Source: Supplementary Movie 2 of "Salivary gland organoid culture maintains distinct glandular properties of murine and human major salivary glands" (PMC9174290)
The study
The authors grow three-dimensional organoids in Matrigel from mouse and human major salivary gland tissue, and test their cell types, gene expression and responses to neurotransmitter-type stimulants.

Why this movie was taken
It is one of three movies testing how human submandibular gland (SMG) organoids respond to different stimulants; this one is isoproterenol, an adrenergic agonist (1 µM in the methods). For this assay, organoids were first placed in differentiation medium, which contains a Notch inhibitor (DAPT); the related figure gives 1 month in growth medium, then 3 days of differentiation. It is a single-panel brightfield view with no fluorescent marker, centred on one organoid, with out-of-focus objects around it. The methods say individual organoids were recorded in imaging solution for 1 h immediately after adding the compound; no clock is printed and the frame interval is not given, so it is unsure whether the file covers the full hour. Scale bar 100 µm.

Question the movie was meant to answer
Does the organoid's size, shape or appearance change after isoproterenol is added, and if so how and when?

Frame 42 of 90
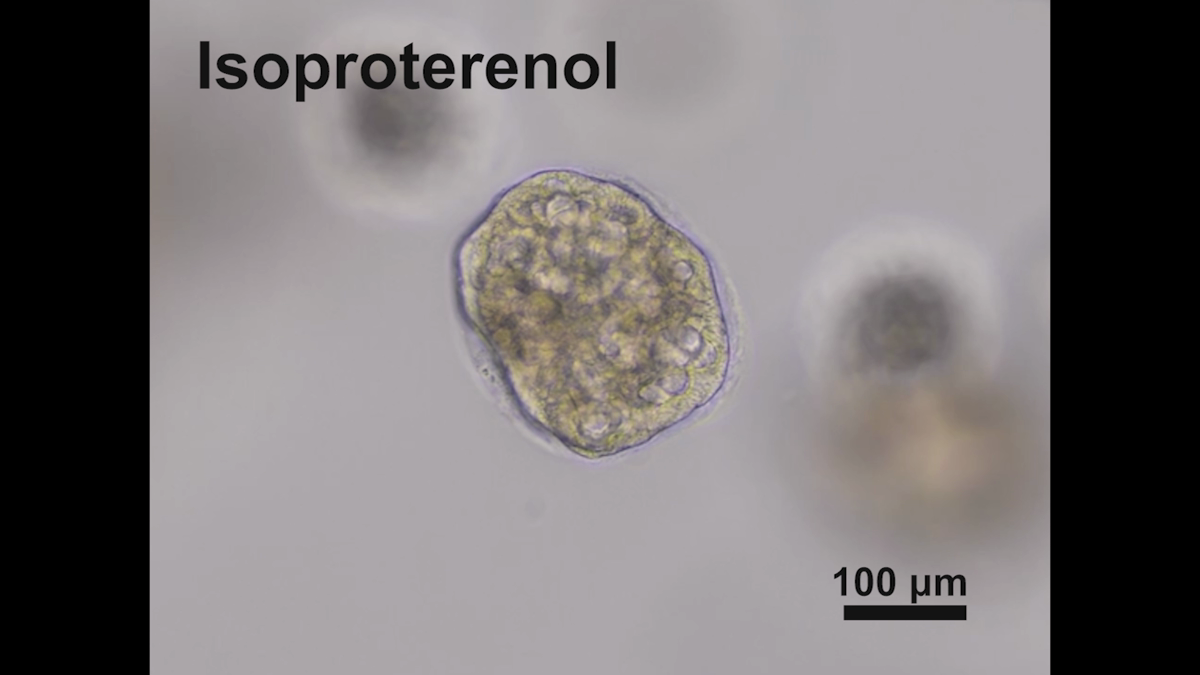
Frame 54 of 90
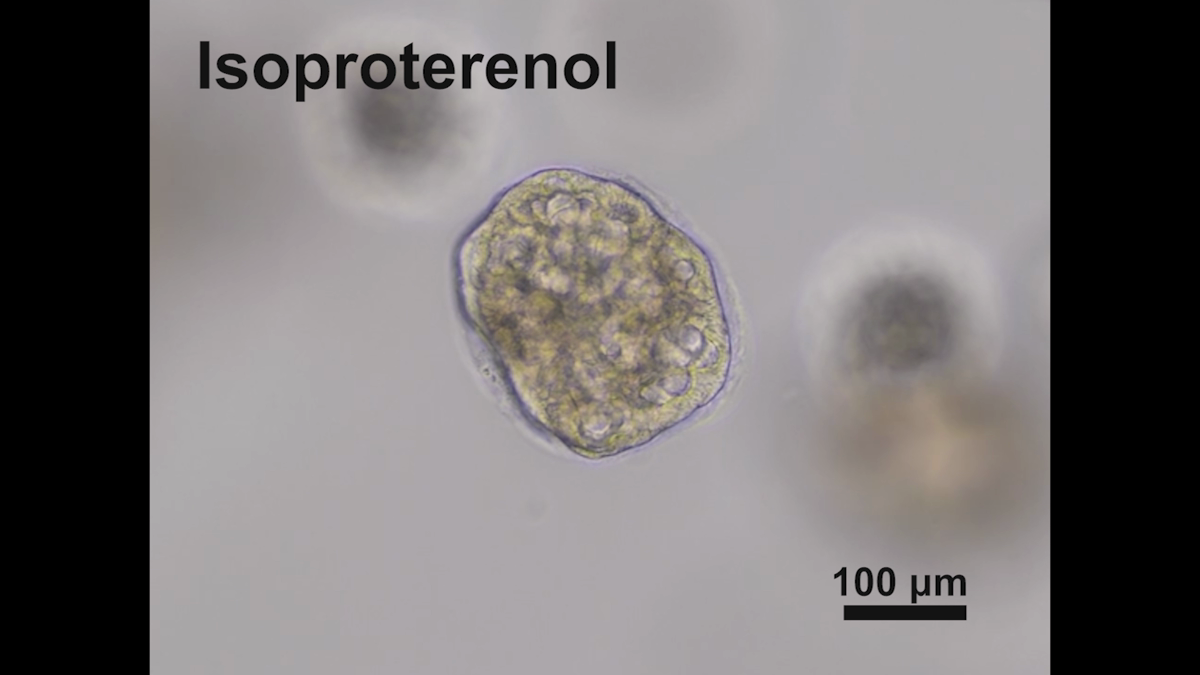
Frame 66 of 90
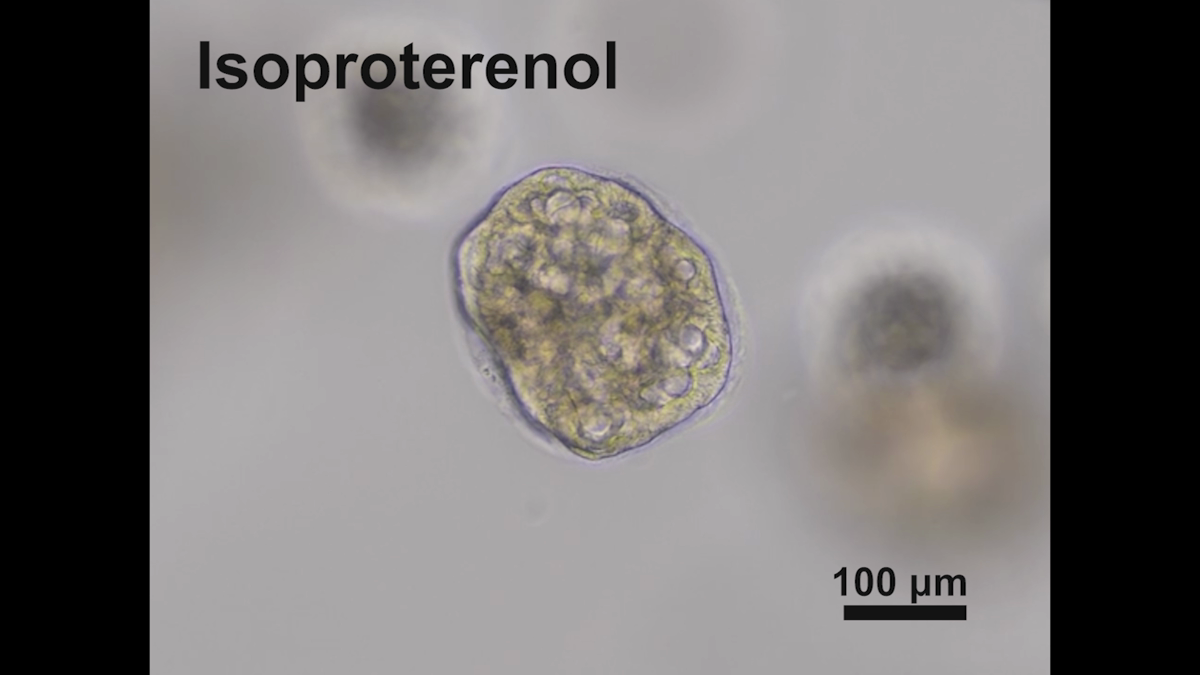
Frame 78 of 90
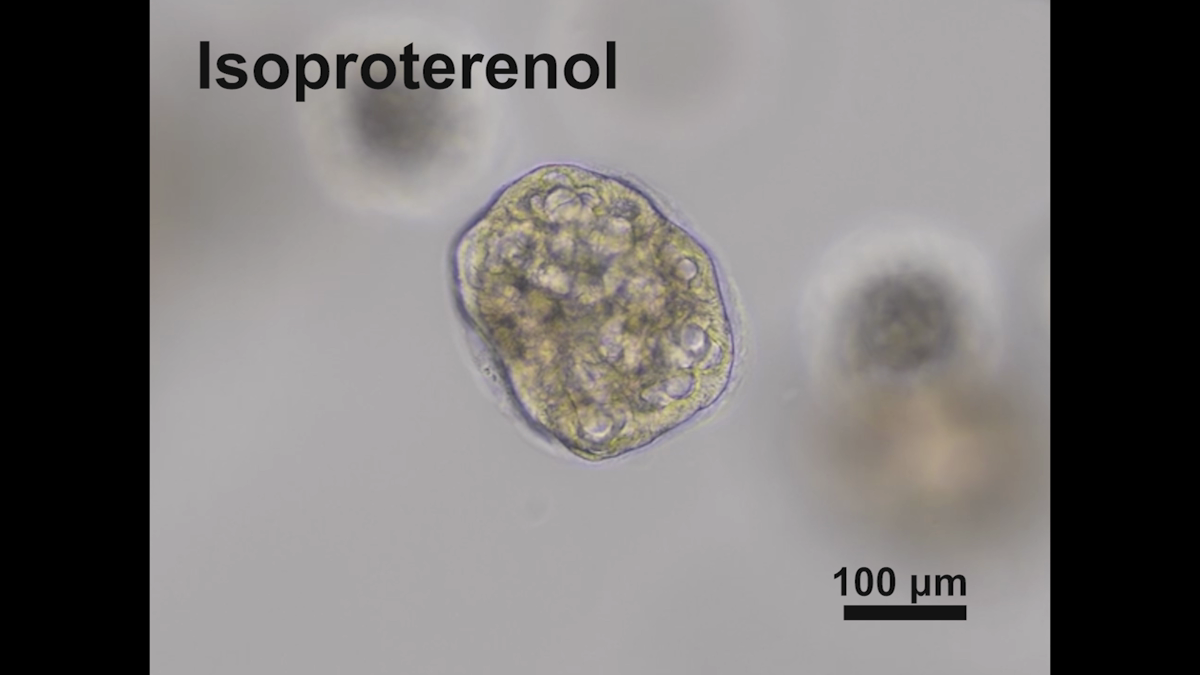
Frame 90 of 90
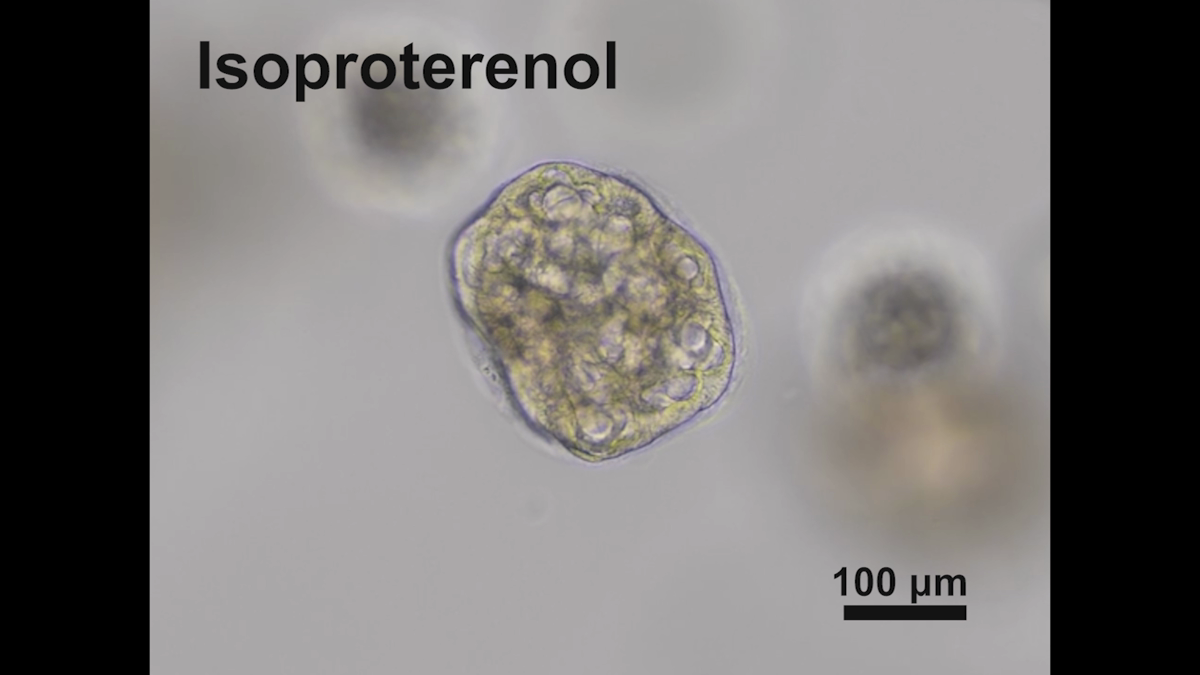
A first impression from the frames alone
Separate clear profiles enlarge faster than the organoid, with no visible merging and no central cavity. In the frames, four of the five profiles followed end 12–17% wider than at the start, against about 6% for the whole organoid, and most of this comes after frame 54. The boundaries between neighbours persist. Inference: many small closed lumens may be filling separately, resembling acini more than a single cyst. Fluid-filled intracellular vacuoles or swelling goblet-like cells would look similar. Isoproterenol is best known for granule exocytosis in acinar cells (established knowledge), so fluid accumulating under β-adrenergic drive would show which transport machinery these differentiated cells have.

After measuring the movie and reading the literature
Small cavities swell within a stimulated gland organoid
In one human salivary gland organoid given an adrenaline-like drug, two of five small clear pockets followed appear to widen by roughly 15–20% while the whole organoid widens by about 4%, with no visible merging; the paper's own still pictures already show drug-treated organoids filled with many walled pockets.

What cannot be tested comes first: there is no vehicle movie, membrane marker, stack or inhibitor, so drug dependence, closure of the cavities and mechanism stay open.

A secreting organoid has no exit for its fluid, so its cavities must inflate. The first reader saw four of five clear profiles widen by 12–17% against 6% for the organoid. The outline widens about 4.3%. Of five profiles, one (B) widens more than this by all three methods, 16–20% by registration and ring fitting. A second (A) does so by two methods, 14–16%, but edge pairs give only 1.10 and 0.98. C is 15% by registration, 4% by ring fit and not wider by edge pairs; D is 9% by registration and mixed by edges; B2 is 6% by registration only. A synthetic enlargement was recovered correctly. Most widening is after frame 54, as for the organoid.

Other measurements cut against the reading. Interior patches away from the followed profiles expand by up to 16%, so widening is not special to the edge. A patch of specks outside shrinks to 0.88 and the rim sharpens, so focus or height may contribute. Against a magnification change, right-rim patches shrink by 1–3%. I saw no merging or central cavity, but one thick brightfield plane cannot exclude connections.

The other movies fit. Under VIP, 3 of 3 unmistakable cavities enlarge, by 63%, 30% and 57% by frame 30, with walls intact. Under carbachol the single cavity widens 15.6% and the organoid about 2%. Cavities outpacing the organoid is ordinary: if tissue volume is constant, geometry requires it. It does not point to acini.

Filling of pre-existing epithelial cavities is my explanation, about 65% likely for A and B. Sections show several lined cavities, some with mucin. Vacuoles or mucous cells remain possible, since profiles are only 18–25 µm wide.

The source text says only that isoproterenol causes swelling, yet Fig. 3e shows isoproterenol organoids filled with walled compartments beside a carbachol cyst and dense vehicle organoids; the mouse panel is similar. Only growth of individual cavities over time is left. The nearest other paper found that carbachol and forskolin, but not isoproterenol, swell human salivary organoids; DAPT differentiation may explain the difference (inference). VIP enlarging microlumens is known in mouse, and lumens that fuse elsewhere do so over days. This is a modest, mostly expected result.

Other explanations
1. Swelling intracellular vacuoles or mucous cells: about 15%. For: profiles are 18–25 µm, one to a few cells, smoothly round. Against: radially striped tissue around B and C looks like epithelium around cavities; sections show multicellular cavities. Untested, needs a membrane marker.
2. Focal plane or organoid height changing, through fixed cavities: about 15% as main cause, minor contribution likely. For: rim sharpens, outside speck patch shrinks to 0.88 and correlation falls, axes disagree. Against: outline grows at the same time, right rim patches shrink slightly, one background object is stable.
3. Lobes of one branched cavity in projection: about 30%; compatible with filling but removes 'separate'. Not testable in one plane.
4. Drug-independent swelling (imaging solution, warming, osmolality): about 15–20%; no vehicle movie. The vehicle still in Fig. 3e shows dense organoids, against it.
5. Dying cells: <5%; no blebbing or debris release seen.
Rivals 3 and 4 can hold together with filling, so figures do not sum to 100%.

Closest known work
Nearest: PMC9174290 (source, opened): Fig. 3e shows the same drug, organoids and multi-compartment swollen state. Left as new: only the growth of individual cavities over time in one organoid (2 of 5 profiles).
Nearest other paper: PMC7541338 (opened): human salivary organoids swell with carbachol and forskolin, with a CFTR inhibitor in the assay; isoproterenol did NOT affect swelling. Same kind of assay, opposite isoproterenol result; the DAPT differentiation in the source is a possible reason (inference).
PMC8397473 (opened): VIP enlarges non-contiguous microlumens in mouse SMG organoids over 2 days, later contiguous. Differs in drug, species and time.
PMC12238380 (opened): multiple lumens fuse to one over days, partly by pressure. No fusion seen here, but the movie is short.
PMC11269295 (opened): clear microlumens in pancreatic tumour organoids swell by fluid intake and fuse; no agonist.
PMC8581054 (passages opened): isoproterenol on human salivary organoids; Notch and differentiation, no swelling passage returned.
PMC9171199 (not opened; abstract): forskolin swelling of gallbladder organoids needs Cl-.

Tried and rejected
Ring fit for D and for the whole organoid locked onto wrong rings; outline replaced by outer-rim crossing, which still strays at a few points near the right edge in frame 90. Registration of T1, T2 and ctl4 lost lock. First VIP cavity tracing failed on internal texture, replaced by watershed with outlines checked by eye. Edge pairs are noisy and disagree between axes; kept as a test, and they went against C, D and partly A. The neighbouring solid organoid in VIP as a non-swelling control: fitted radius wandered 91–95 px, seed moved, outline unchecked, not used. An earlier registration run gave no output. Searches for salivary acinar, vacuole and multi-lumen cAMP literature gave nothing closer by title and abstract.

